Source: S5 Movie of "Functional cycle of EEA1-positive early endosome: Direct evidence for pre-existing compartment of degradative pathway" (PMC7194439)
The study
The authors stimulate cultured cells with EGF, so that EGF and its receptor (EGFR) are taken up in a synchronised wave, and follow the vesicles that carry them by confocal microscopy of fixed and live cells.

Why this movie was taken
Endosomes in most cells are too small to show detail. PAE A11 cells (porcine aortic endothelium) stably express EGFR-GFP; in strongly expressing cells endosomes are enlarged. Green is EGFR-GFP, which can label many membranes whether or not the receptor has bound EGF. Red is EGF coupled to quantum dots (QD655), given as a 5 min pulse at 37°C and then washed out. EEA1, the early endosome protein studied in the paper, is not labelled here. Single panel, one confocal plane, live at 37°C, one frame every 4.95 s, 69 frames; the printed clock (min:s) runs from 00:00 to 05:36 and counts from the start of imaging. The delay after the EGF pulse is not stated. Scale bar 3 µm. Arrows in some frames were added by the authors.

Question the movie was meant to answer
How do EGF-carrying endosomes behave towards neighbouring endosomes over several minutes, and how are the green and red signals arranged on them?

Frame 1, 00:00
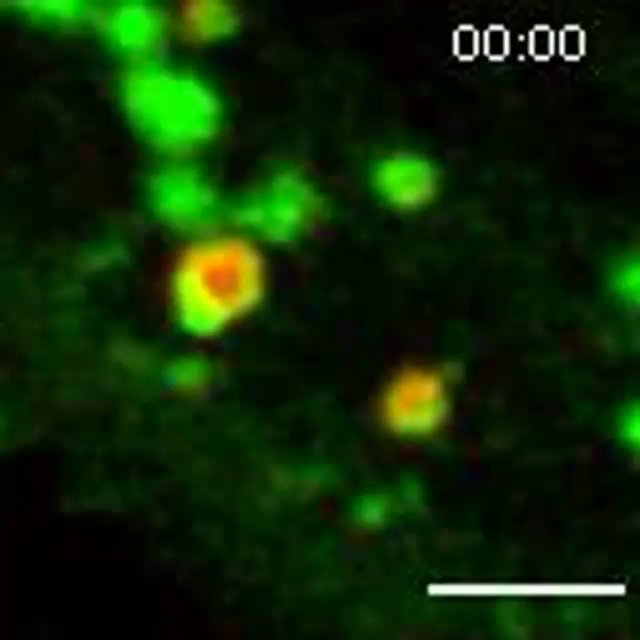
EGF binding drives EGFR off the endothelial cell surface into small vesicles, which in other work dock and fuse with early endosomes through Rab5 and tethers such as EEA1. There, receptors are either returned to the surface or packed into intraluminal vesicles for degradation. The brief EGF-QD pulse marks endosomes that took up cargo as one cohort, while EGFR-GFP also outlines compartments with no detectable ligand. The movie asks whether these two populations merge, exchange content or merely touch.

At the start, the cell already holds EGF in discrete endosomes. The largest, roughly 1.3–1.5 µm across and enlarged by receptor overexpression, concentrates EGF-QD in an off-centre core surrounded by EGFR-GFP. This fits ligand inside the lumen, probably free or on internal vesicles, with receptor on the limiting membrane, though blur at this scale prevents a firm assignment. On one side sits an EGFR-rich lobe with little EGF: either a membrane domain of the same endosome or a second vesicle docked to it. A smaller EGF-positive endosome lies apart. Several EGFR-bearing compartments with little or no EGF cluster against the opposite side of the large endosome, close enough for tethering, but one plane cannot show whether they are attached.

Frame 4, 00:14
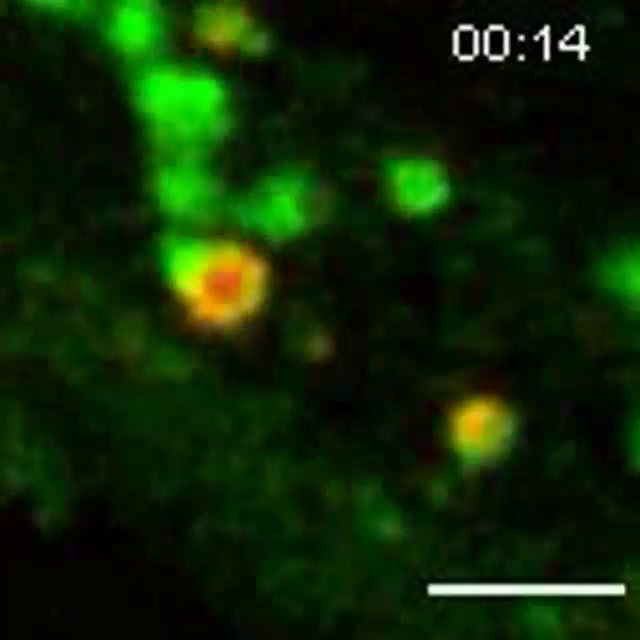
The large endosome keeps its EGFR-rich lobe distinct from its EGF-QD core, but the lobe travels round the rim. It creeps by about 40° over the first 9 s, then about 50° more by 14 s, a quarter turn in all, ending up facing the EGFR-rich cluster. Passing through intermediate positions, it most simply reads as a docked vesicle rolling over the surface, or the whole endosome turning with its lobe attached. Either would fit a tether, or a fluid membrane, that holds without fixing position. One vesicle leaving as another arrives is harder to square with this steady progress, though 5 s sampling cannot exclude it. The signals have not visibly mixed, so contact has not led to obvious content exchange.

The smaller EGF endosome barely moves for 9 s, then shifts about 1.3 µm in one interval, roughly 0.25 µm/s on average. This stop-and-go step probably reflects motor-driven transport along a microtubule, a track not labelled here. The endosome carries its EGF as a compact unit, and the large endosome hardly moves meanwhile.

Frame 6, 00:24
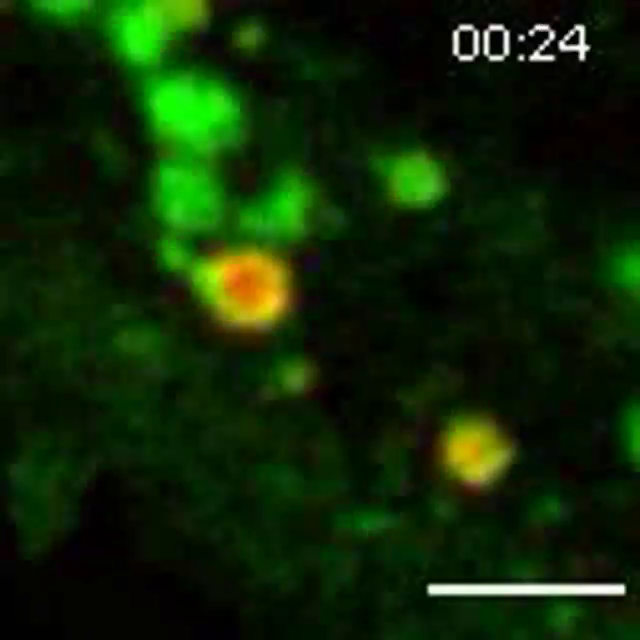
The large endosome is drawing away from the neighbouring EGFR-rich cluster while its lobe stays joined to it. It moves about 0.4 µm over 10 s. The single broad lobe of 14 s narrows at 19 s, and by 24 s it has become a tapered shoulder on the endosome and a small EGFR-bearing piece beside the cluster, joined by a thin bridge. The EGF-QD core travels whole, with no detectable ligand in the bridge or the piece left behind.

This suggests the contact holds under pull. Either a docked vesicle is being stretched between two tethers, or an EGFR-rich tubule is drawn from the endosome's own membrane, the geometry that precedes recycling fission in other work. Separation is not visible here, and the bridge is near the resolution limit.

The smaller EGF endosome has slowed from its long jump to two steps of about 0.4 µm in different directions, a net 0.45 µm in 10 s, consistent with stop-and-go transport that can change course. A faint vesicle carrying both labels drifts past the large endosome without docking.

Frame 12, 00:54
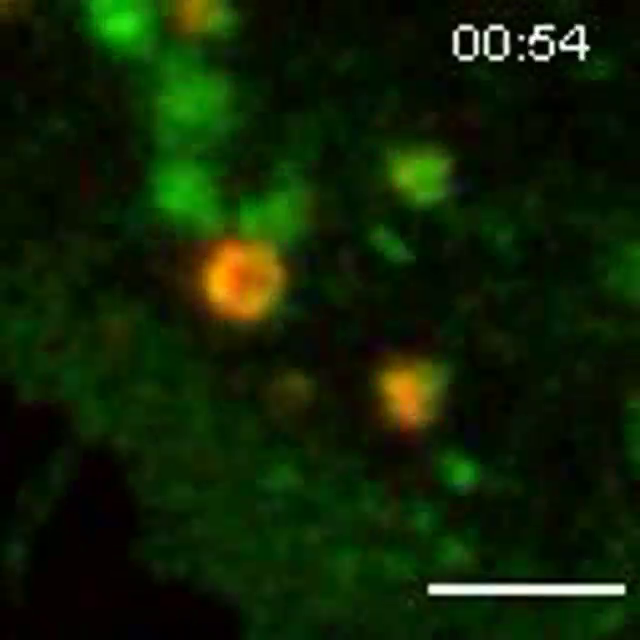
The large endosome does not visibly pinch off its EGFR-rich extension; instead it returns to the neighbouring cluster. From 29 to 34 s the piece left beside the cluster and the shoulder come together again, so the connection survived the pull. By 49–54 s the endosome is rounded and touches the cluster, with no separate lobe resolved. The extension has probably been absorbed, but it may have joined the cluster or left the plane. At 39 s EGF-QD briefly forms a cap opposite an EGFR-richer side, perhaps from rotation or movement during the scan. EGF-QD then dominates more of the endosome, but EGFR-GFP fades across the cluster too, so bleaching or focus drift could explain this without ligand transfer.

The smaller EGF endosome pauses until 39 s, creeps, then jumps about 0.9 µm in the last interval, ending about 1.2 µm closer to the large one. From 44 s its EGFR-rich side is distinct from its EGF-QD, suggesting a membrane domain or a docked vesicle here as well.

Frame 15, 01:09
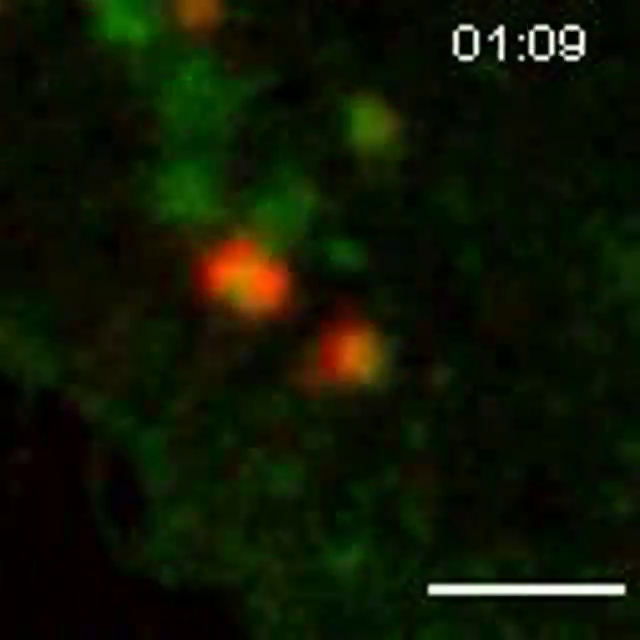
The smaller EGF endosome approaches the large one by bidirectional, stop-and-go transport. It advances about 0.5 µm by 59 s, slips most of the way back by 64 s, then jumps about 0.9 µm in the next interval, leaving their centres roughly 2 µm apart with a clear gap. Such reversals fit opposing microtubule motors, such as dynein and kinesin, although a loose tether could also hold it back. Its EGFR-rich side keeps facing away from the large endosome through the reversal, so this is probably a real domain or docked vesicle rather than a motion artefact.

The large endosome stays against the EGFR-rich cluster without visible fusion. By 69 s its EGF-QD forms two lobes around an EGFR-richer notch, perhaps separate luminal masses or two joined compartments. EGFR-GFP dims across the cell and its edge looks different, so a focus shift may have exposed another section; ligand transfer or fission cannot be inferred.

An EGFR-bearing vesicle with little EGF travels about 1 µm independently, most of it before 64 s.

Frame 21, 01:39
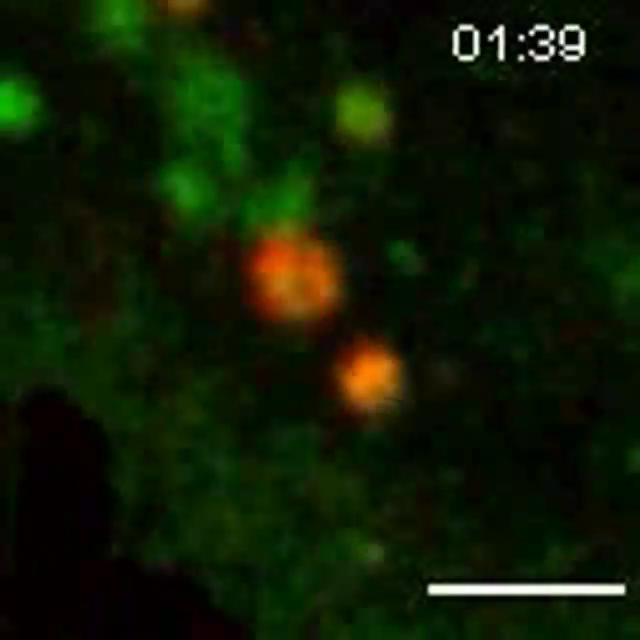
The large endosome stays tethered, or at least closely apposed, to an EGFR-bearing neighbour while moving sideways. It holds position until about 84 s, then moves roughly 0.8 µm toward the smaller endosome's side, with over half of that in the final 5 s. The cluster hardly moves, so the endosome draws away from one EGFR-rich compartment but still touches the next. This fits a contact that can slide or pivot under motor pull, although one plane cannot prove attachment.

The two-lobed EGF-QD pattern is gone by 74 s, making two joined compartments less likely. By 99 s EGF-QD forms an uneven ring around an EGFR-richer centre, perhaps ligand near the limiting membrane with receptor on internal vesicles, or just a different section.

The smaller endosome slows after 79 s and its two labels come to overlap. Its EGFR-rich domain may have remixed or rotated out of view. Movement during the scan could also have created the earlier offset, but steps just as long at 14 and 54 s produced hardly any, so this explanation is weak. The endosomes remain about 2.0 µm apart, centre to centre, without fusing.

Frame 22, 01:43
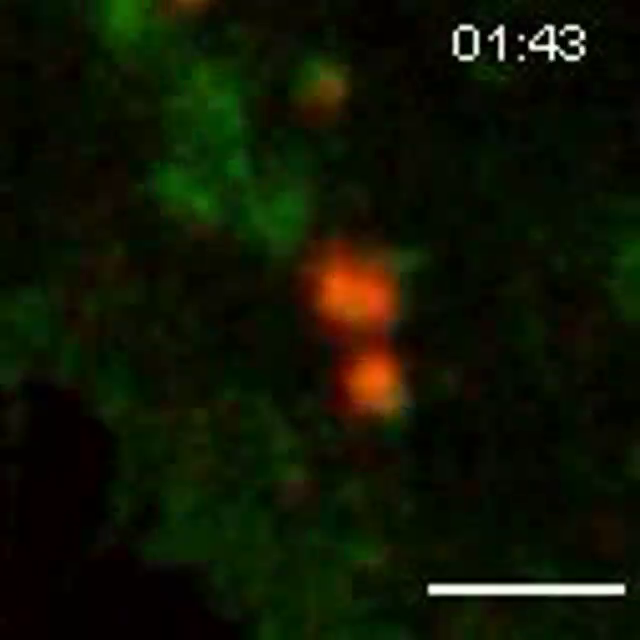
The large endosome breaks its close apposition to the EGFR-bearing cluster and moves up against the smaller EGF endosome. It travels about 1.0 µm in this 5 s interval, continuing the move that began before 99 s, while the cluster and smaller endosome hardly shift. A narrow gap now separates it from the cluster, so any earlier tether has probably released, though a thin or out-of-plane link could persist. Microtubule motors probably drive the step.

The EGF endosomes' centres are now about 1.4 µm apart, down from 2.0 µm. Their EGF-QD signals meet at a dim waist, which fits docking or near-contact but does not show fusion. The large endosome also reaches a small EGFR-bearing vesicle that stayed in place.

The EGF-QD ring has gone, so it was probably a transient section or orientation. The smaller endosome again has an EGFR-richer side facing away from its neighbour despite scarcely moving, which favours a real domain or docked vesicle.

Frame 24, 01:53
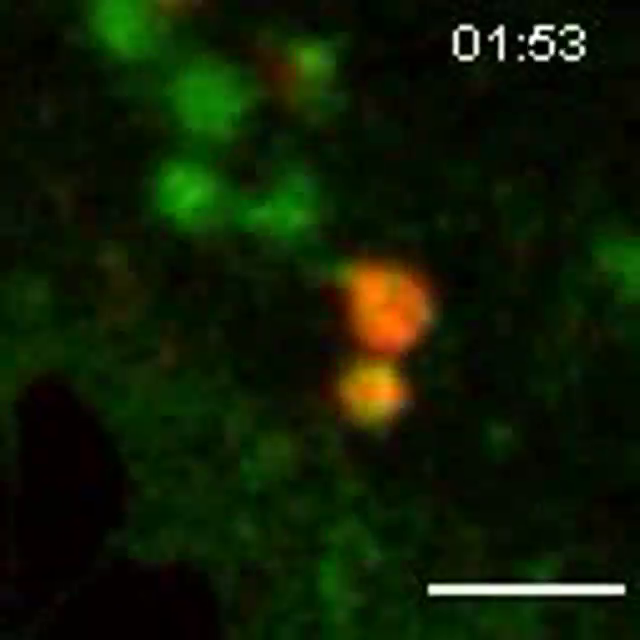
The two EGF endosomes now hold together as a docked pair without visibly fusing. The large one moves another 0.5 µm or so by 01:48, then nearly stops, while the smaller one shifts only slightly. Their centres close to about 1.3 µm, and by 01:53 their edges touch at a narrow neck. The smaller endosome keeps a higher EGFR-to-EGF ratio than its partner, which argues against extensive content mixing; it now shows EGFR-GFP around much of an EGF-QD core.

I probably called the tether to the EGFR-rich cluster released too early. At 01:53 the large endosome has a small EGFR-bearing point facing the cluster, and a faint EGFR-GFP strand spans the widening gap. This suggests a membrane tubule or stretched docked vesicle, though it may be new and lies near the detection limit.

EGFR-GFP brightens everywhere and the cluster resolves into several rounded compartments. Recovered focus explains this better than receptor delivery, and means bleaching cannot account for all the earlier fading.

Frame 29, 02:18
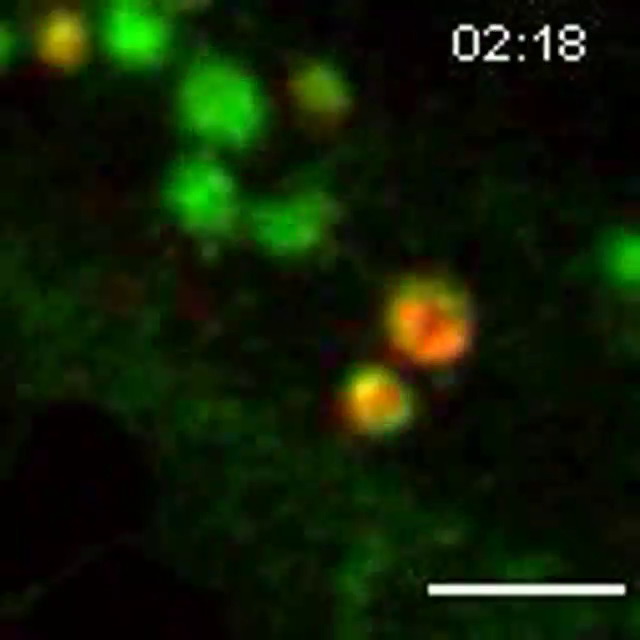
The two EGF endosomes stay paired but do not fuse, and their contact looks looser than I said at 01:53. Their centres separate from about 1.3 to 1.4–1.5 µm, and a narrow gap shows by 02:13. The larger then swings partway around the smaller, as a flexible tether would allow, though independent movement is also possible.

The link to the EGFR-rich cluster also seems elastic. The large endosome holds until 02:08, then recoils about 0.3 µm toward the cluster by 02:13, with its EGFR-bearing point and a faint strand facing it. The smaller endosome shifts with it by a similar amount in nearly the same direction while the cluster barely moves, so the pair is probably still coupled across its gap. The large one then steps about 0.7 µm away. By 02:18 no strand is visible, so it has probably retracted, broken or left the plane. EGFR-GFP now forms a broader crescent on the cluster-facing side, perhaps partly from the absorbed extension.

The smaller endosome shows an EGFR-GFP rim around EGF-QD at 02:13 and 02:18, supporting receptor on the limiting membrane and ligand inside. Another EGF-positive endosome appears beside the cluster's far end at 02:18, by transport or from another plane.

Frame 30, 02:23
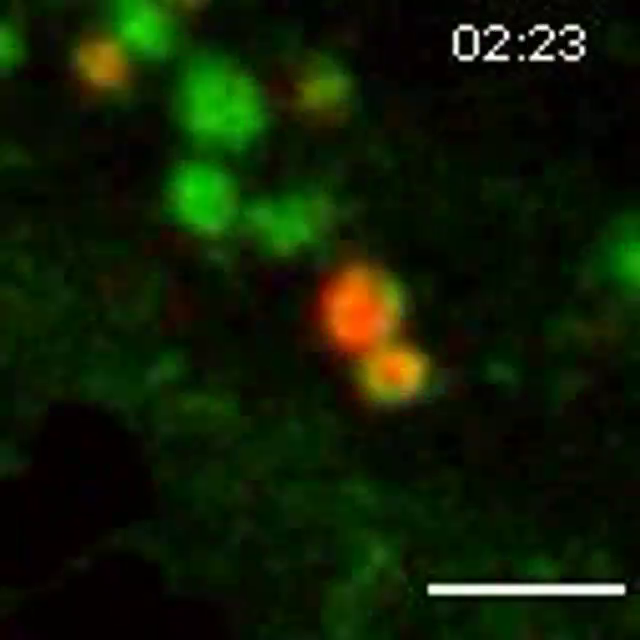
The two EGF endosomes pivot around each other and come back into close contact, still without visibly fusing. The large one moves about 1.1 µm back toward the EGFR-rich cluster while the smaller moves about 0.5 µm, partly in the other sideways direction. The line between them turns by roughly 60°, and their centres close from about 1.5 to 1.1 µm. Re-contact after the gap at 02:18 favours a flexible tether over chance, though separate motor pulls remain possible.

The smaller endosome keeps an EGFR-GFP rim around a compact EGF-QD core, and its partner stays EGF-rich, so contact has not caused obvious mixing. The large endosome's EGFR-rich crescent now faces away from the cluster, suggesting that it rotated or its domain shifted; movement between channel scans could exaggerate this. Its return could be elastic recoil, but no strand is resolved.

Beside the cluster's far end, the other EGF-positive endosome moves about 0.7 µm past an EGFR-rich neighbour, so it is mobile within this plane.

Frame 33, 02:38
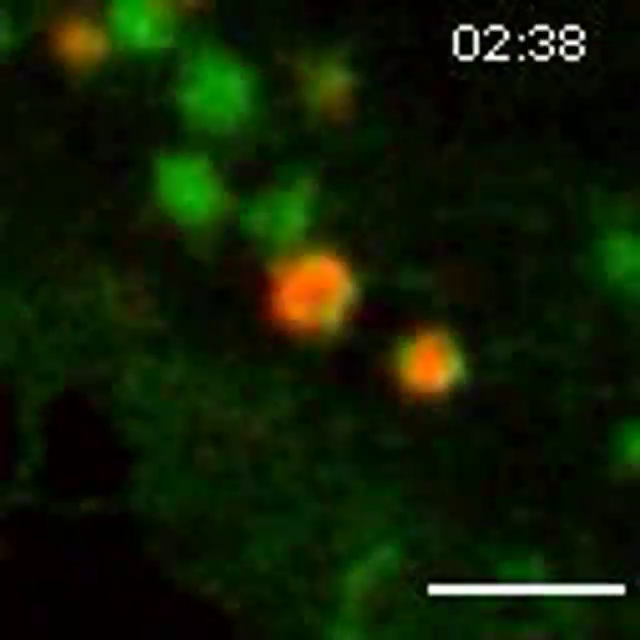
The two EGF endosomes come apart without visibly fusing, and the large one re-engages the EGFR-rich cluster. By 02:28 their centres have moved from about 1.1 to 1.4 µm apart, and they stay close until 02:33. They then part abruptly: the large endosome moves roughly 0.9 µm to the cluster and the smaller about 0.5 µm away from it, leaving their centres about 2.1 µm apart with a clear gap. Such opposite displacements fit release or overstretching of a weak tether, with motors pulling each way or the cluster link recoiling. If a flexible tether held the pair, as I favoured at 02:23, it was reversible.

The large endosome now touches the cluster's nearest EGFR-bearing compartment, again without visible fusion, and keeps an EGFR-rich edge facing away from it. The smaller one keeps an EGF-QD core with EGFR-GFP at its flanks. Its core looks more EGF-rich than at 02:23, but label ratios fluctuate with focus, so brief content exchange is neither shown nor excluded.

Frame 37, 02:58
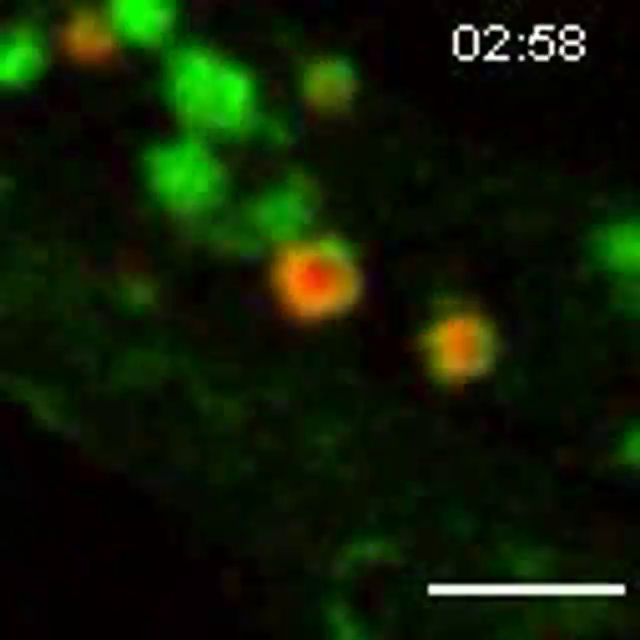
The large endosome stays linked to, or held beside, the EGFR-rich cluster, while the smaller EGF endosome moves off without fusing. By 02:48 the large one has strayed about 0.45 µm from the cluster, leaving little or no gap, then returns by 02:53. This out-and-back movement again fits an elastic tether, though opposing motors could do the same. The two EGF endosomes' centres close to about 1.9 µm at 02:48 without re-docking. The smaller one then jumps about 1.1 µm, probably motor-driven, ending roughly 2.4–2.5 µm away.

At 02:53 the large endosome puts out a faint EGFR-bearing strand, about half a micrometre long and without detectable EGF-QD. It points away from the cluster, on the side the smaller endosome has moved to, but does not reach it. By 02:58 the strand is gone and a small EGFR-rich lobe sits on that part of the rim: perhaps a tubule retracting, or a docked vesicle. The endosome now has a central EGF-QD core within a mixed EGFR-GFP/EGF-QD rim. This supports ligand in the lumen and makes the ring at 01:39 more likely a passing section or orientation.

The cluster's EGFR-GFP brightens together, more likely through focus than receptor delivery.

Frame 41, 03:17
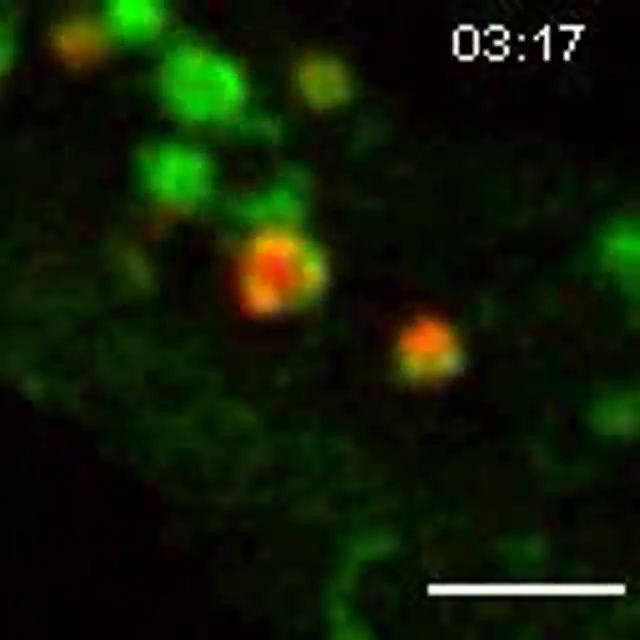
The large endosome stays apposed to the EGFR-rich cluster and pivots around its nearest compartment rather than fusing. It moves about 0.5 µm, mostly by 03:08, while the cluster shifts less than 0.2 µm, and their edges still touch. This supports a tether that holds without fixing position, although one plane cannot prove attachment.

By 03:08–03:13 the endosome has a nearly continuous EGFR-GFP-rich rim around an EGF-QD core, the clearest evidence yet for receptor on the limiting membrane and ligand in the lumen. The small lobe of 02:58 has merged into that outline, perhaps by absorption or rotation. By 03:17 an EGFR-rich domain or docked vesicle faces the smaller endosome, and EGF-QD bulges on the opposite side.

The smaller endosome creeps about 0.5 µm in a similar direction, remaining about 2.5 µm away. Its rim also becomes one-sided from 03:13. The label offsets point in different directions in the two endosomes, so a uniform channel shift cannot explain both, though rotation or movement during scanning could.

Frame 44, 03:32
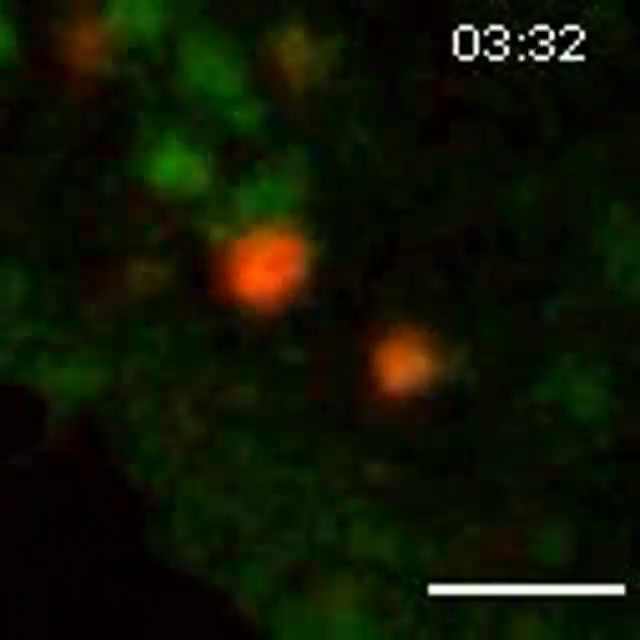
The large EGF endosome stays in place against the EGFR-rich cluster, again without visible fusion. It shifts about 0.3 µm by 03:22, then hardly moves, and its edge keeps touching the nearest EGFR-bearing compartment. At 03:22 EGFR-GFP runs from that compartment along the endosome's flank, and by 03:27 an EGFR-bearing shoulder on its other side points toward a second, rounder compartment with a faint strand. Two attachment points could explain why it is now held more steadily, but overlapping blurred membranes could look the same.

The domain facing the smaller endosome thins by 03:27, and by 03:32 EGF-QD dominates both endosomes. EGFR-GFP dims across the whole cell as the cell edge changes, so a focus shift, perhaps with some bleaching, explains this better than receptor sorting or loss; the rim may simply be undetected.

The smaller endosome creeps about 0.45 µm in small steps, staying about 2.6–2.8 µm away.

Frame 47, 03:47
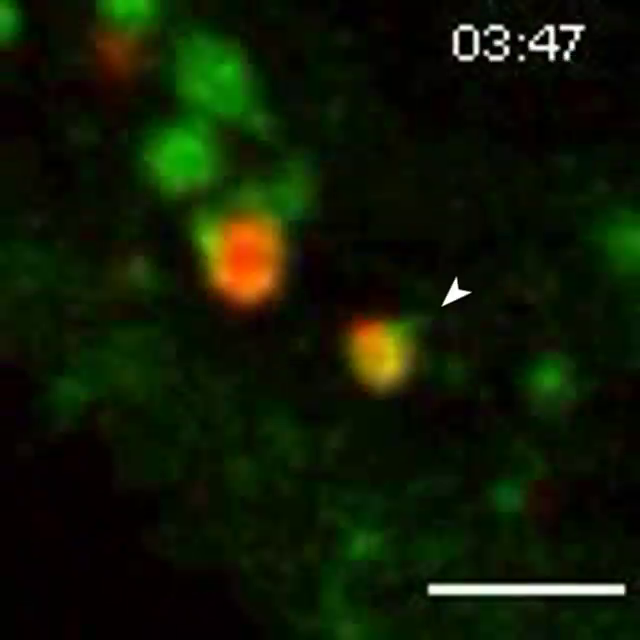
The smaller EGF endosome extends a thin, EGFR-rich process with no detectable EGF-QD, marked by the authors' arrowhead. EGFR-GFP tapers from its far side by 03:37 and 03:42. By 03:47 this becomes a fine point about 0.3–0.4 µm long, turned obliquely away from the large endosome. This fits a tubule pulled by a motor, or one that could carry receptor toward recycling while ligand stays in the body. It could also be a stretched tether or docked vesicle. No fission is visible, and exclusion of bulky quantum dots from a narrow tubule would not prove sorting of receptor from ligand.

The large endosome again shows an EGFR-GFP rim around its EGF-QD core, supporting the view that the rim was merely undetected at 03:32. Its EGFR-richer flank faces the second cluster compartment, consistent with two contacts, though continuity is unresolved. EGFR-GFP brightens across the cluster too, so recovered focus is likelier than receptor delivery. The two EGF endosomes each shift about 0.3–0.4 µm, remaining roughly 2.5 µm apart.

